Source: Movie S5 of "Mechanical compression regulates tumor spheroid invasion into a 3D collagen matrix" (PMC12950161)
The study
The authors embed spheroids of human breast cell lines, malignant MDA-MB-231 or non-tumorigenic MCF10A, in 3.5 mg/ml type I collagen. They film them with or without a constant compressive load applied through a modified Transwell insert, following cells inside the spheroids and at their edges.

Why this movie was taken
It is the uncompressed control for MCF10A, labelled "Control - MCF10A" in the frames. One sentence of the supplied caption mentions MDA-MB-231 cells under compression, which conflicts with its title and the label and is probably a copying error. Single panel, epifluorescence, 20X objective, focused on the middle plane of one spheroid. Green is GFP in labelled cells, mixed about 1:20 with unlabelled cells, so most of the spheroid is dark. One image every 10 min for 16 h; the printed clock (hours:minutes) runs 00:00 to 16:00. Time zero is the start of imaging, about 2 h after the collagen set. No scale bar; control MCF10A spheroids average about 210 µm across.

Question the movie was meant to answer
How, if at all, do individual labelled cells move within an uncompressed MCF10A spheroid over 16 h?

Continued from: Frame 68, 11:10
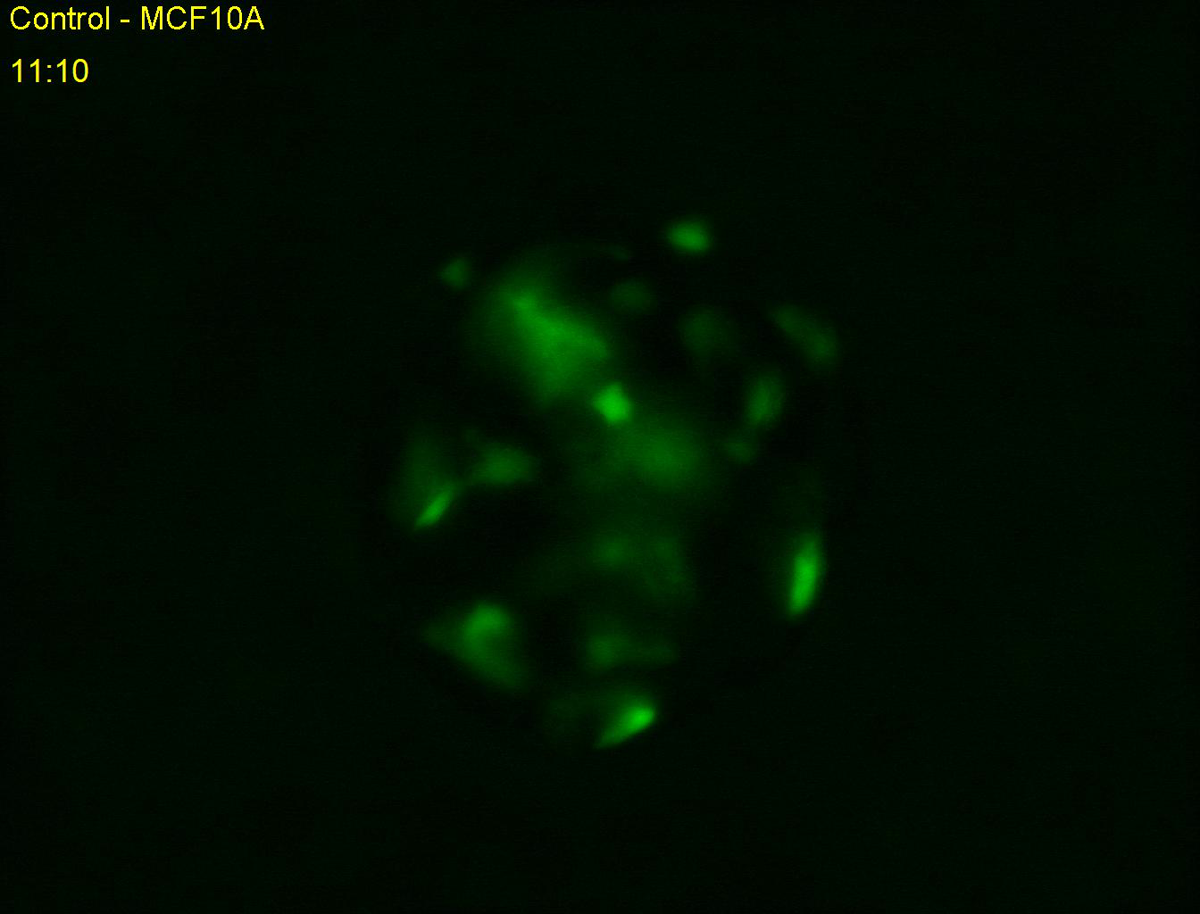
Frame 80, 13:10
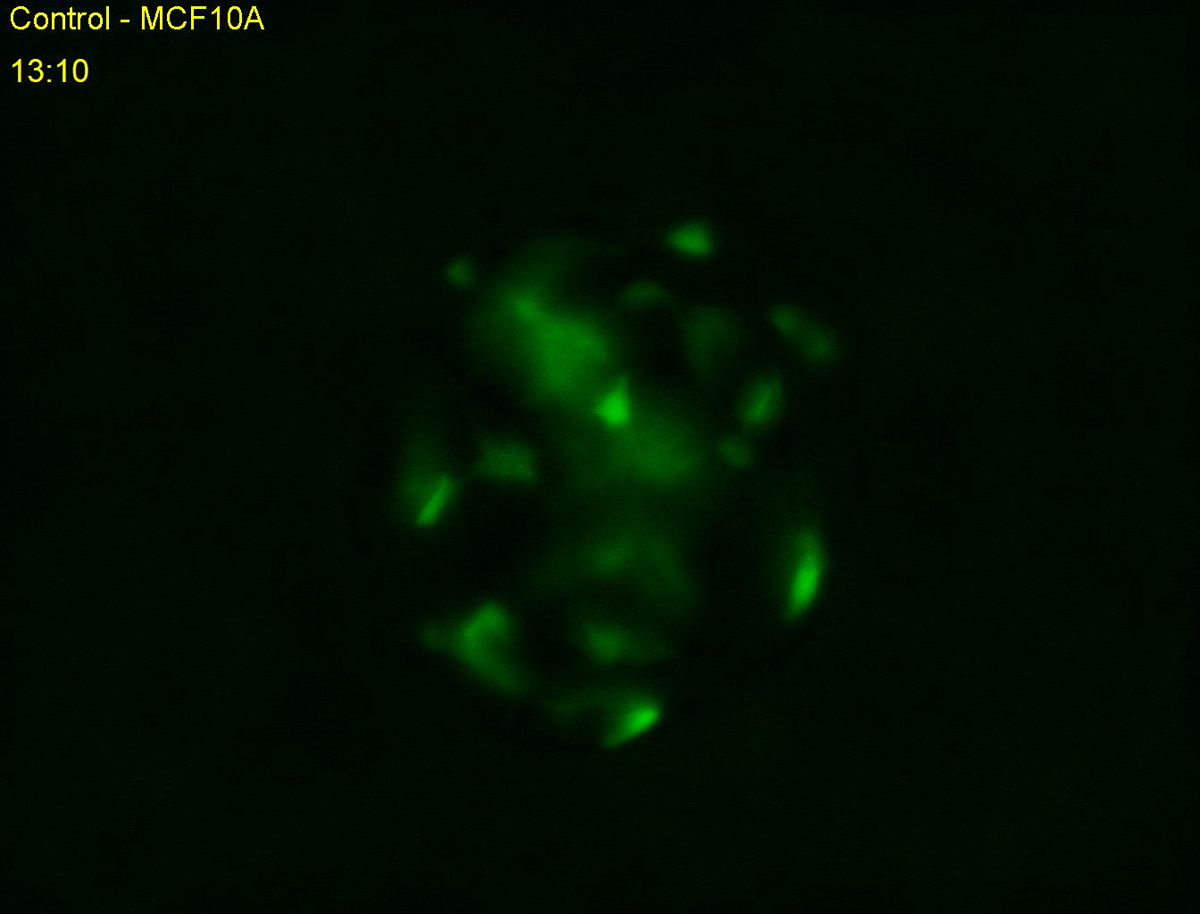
The MCF10A spheroid keeps its overall order: over two more hours no labelled cell visibly enters the collagen and there is no common rotation. The rejoined body of the crescent-shaped cell at the margin stays put, and two brighter lobes become distinct within it. These may be two adjoining cells, or one cell thinning in the middle.

Inside, most cells deform in place. The bright central cell holds its block shape until about 12:30, then draws out a short point toward the outer part of the hazy band, probably through its own cortical actin or a neighbour's squeeze. On the flank opposite the tailed cell, the neck between the wedge and the elongated cell thins until it parts, and the wedge becomes a separate block. Withdrawal of a process would explain this, and it shows that the two bodies can now move apart. A faint cell between the hazy band and the bright polar cell flattens into an arc, its centre shifting about 5 µm, though changing focus could contribute. The fainter partner of the interior pair moves up to about 4 µm further inward, away from its neighbour, so slow local displacement continues.

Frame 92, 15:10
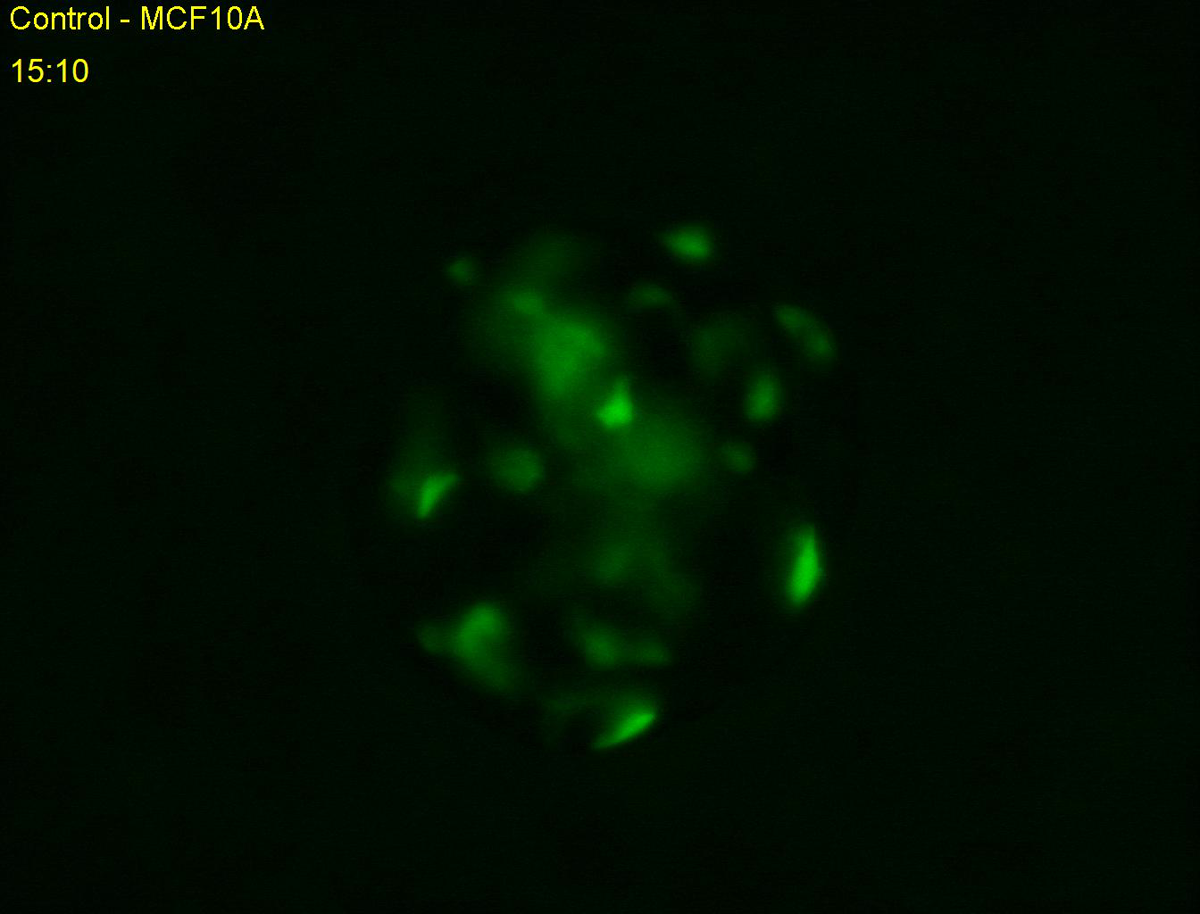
The MCF10A spheroid keeps its tracers in order, with no shared rotation and no labelled cell entering the collagen. The strongest reshaping is on the flank opposite the tailed cell. The block left after the wedge lost its link loses its corners from about 14:10 and becomes round, its centre shifting roughly 5 µm inward. Having withdrawn its process, it is probably rounding up under cortical tension. Rounding before mitosis is possible, but no division is seen and GFP does not show chromosomes. Over the same period the neighbouring elongated marginal cell bends, its inner end broadening toward the interior, perhaps as it adjusts to the changing space.

The bright central cell keeps its short point and its place, so that shape is more than a brief twitch. At the margin, the tailed cell advances another 3–4 µm along the edge toward the bright polar cell while its bright body lengthens slightly. On the opposite flank the elongated cell also shifts about 4 µm toward that pole. Cells on both flanks moving the same way cannot be whole-spheroid rotation, so surface cells appear to creep individually. The cell at the lower pole thins along the boundary.

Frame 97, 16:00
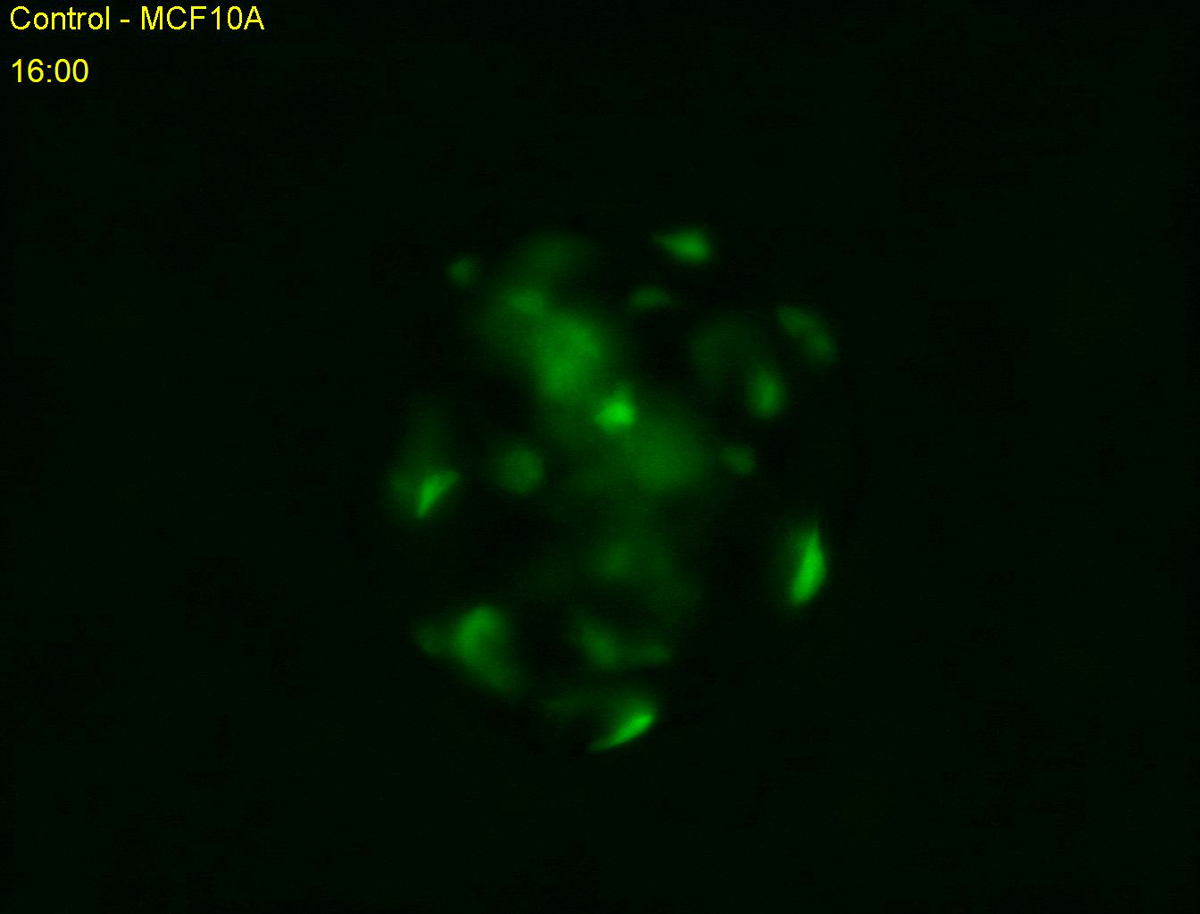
The MCF10A spheroid ends the 16 hours with its cells still deforming within a broadly preserved arrangement. Over these last 50 minutes the bright central cell gradually shortens the point it drew out after 12:30, almost without moving, so that protrusion lasted for hours but led to no visible migration. The faint arc-shaped cell nearer the pole loses its trailing end and becomes a short lens, while the polar cell tapers further along the boundary. Local actomyosin remodelling probably drives these changes, though slight focus shifts could contribute.

The cell that rounded on the flank opposite the tailed cell stays round and undivided, which makes mitotic rounding less likely and retraction under cortical tension more so.

Across the movie, several tracers end within 10 µm of where they began, but a few, including both flank cells, move about 12–14 µm, and one interior cell about 20 µm. There is no common rotation or visible invasion. Uncompressed MCF10A tissue here is slow and crowded rather than motionless, probably confined by cohesive junctions, though sparse labels in one plane could miss exchanges elsewhere.

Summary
MCF10A cells form a cohesive ball, probably held by E-cadherin junctions coupled to actomyosin; moving within it requires yielding contacts. Sparse GFP cells report position and shape among unlabelled neighbours. From 00:00 to 16:00 the tissue kept its overall arrangement, without common rotation (about 1° net by a fit to nine tracers), visible division or labelled cells entering the collagen. A shared shift of about 5 µm in the first five hours is probably drift; the uncompressed bright-field MCF10A film shifts similarly, background included.

Individual cells kept remodelling. A branching interior cell vanished by 02:40, probably leaving focus. An arched process between two interior cells broke at about 06:10. The bright central cell became notched by 07:10, mostly recovered by about 08:10 and held a point after 12:30. On the flank opposite the tailed cell, an inner process formed a continuous link with the elongated cell by 07:10, parted from it between 11:10 and 13:10, and became a round body by 15:10.

Small steps added up: four of ten tracers moved roughly 12–20 µm if the spheroid is of average size. The tissue is slow and locally adjustable rather than locked.

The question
Labelled cells move slowly and locally. Between 00:00 and 16:00 six of ten followed cells shift by less than 10 µm, by estimated scale. The tailed marginal cell advances 12–14 µm along the edge toward the bright polar cell, the elongated cell on the opposite flank moves about as far toward the same pole, and the faint arc-shaped cell near that pole drifts about 12 µm. That is just under 1 µm per hour net. Flank cells moving the same way argue against rotation, and unequal paths against simple drift.

For comparison, bright spots tracked the same way shift a median of about 1.1 µm per hour here and about 2.4 µm in the matching uncompressed MDA-MB-231 film. With one spheroid each this is only suggestive. The same tracking gives about 1.7 µm in the compressed MCF10A film, but its signal falls by nearly half, so it does not settle the effect of load.

The movie answers partly. Slow in-plane motion is clear, but sparse labels, blur and one plane cannot exclude neighbour exchange or vertical movement.

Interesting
1. The crescent-shaped marginal cell lengthens by 03:10, breaks into two faint pieces by 07:10, and the pieces rejoin between 09:30 and 10:10 into a body that ends within a few micrometres of its original site. This may be reversible surface spreading by one cell. Confidence is moderate; confocal stacks with a membrane marker would test it.

2. Two interior cells on the tailed cell's side lie about 15 µm apart at 00:00 and almost 30 µm at 16:00, the fainter one passing from the outer to the inner side of its neighbour. This could be a slow neighbour exchange. Confidence is low, since shapes and focus change along the way; nuclear labels in all cells with 3D tracking would test it.

3. The process that shortens into a round body between 07:10 and 16:00 may reflect retraction under cortical tension. The shape change is clear, the cause a guess. Myosin and chromosome reporters, with ROCK inhibition, would separate tension from mitotic rounding or defocus.

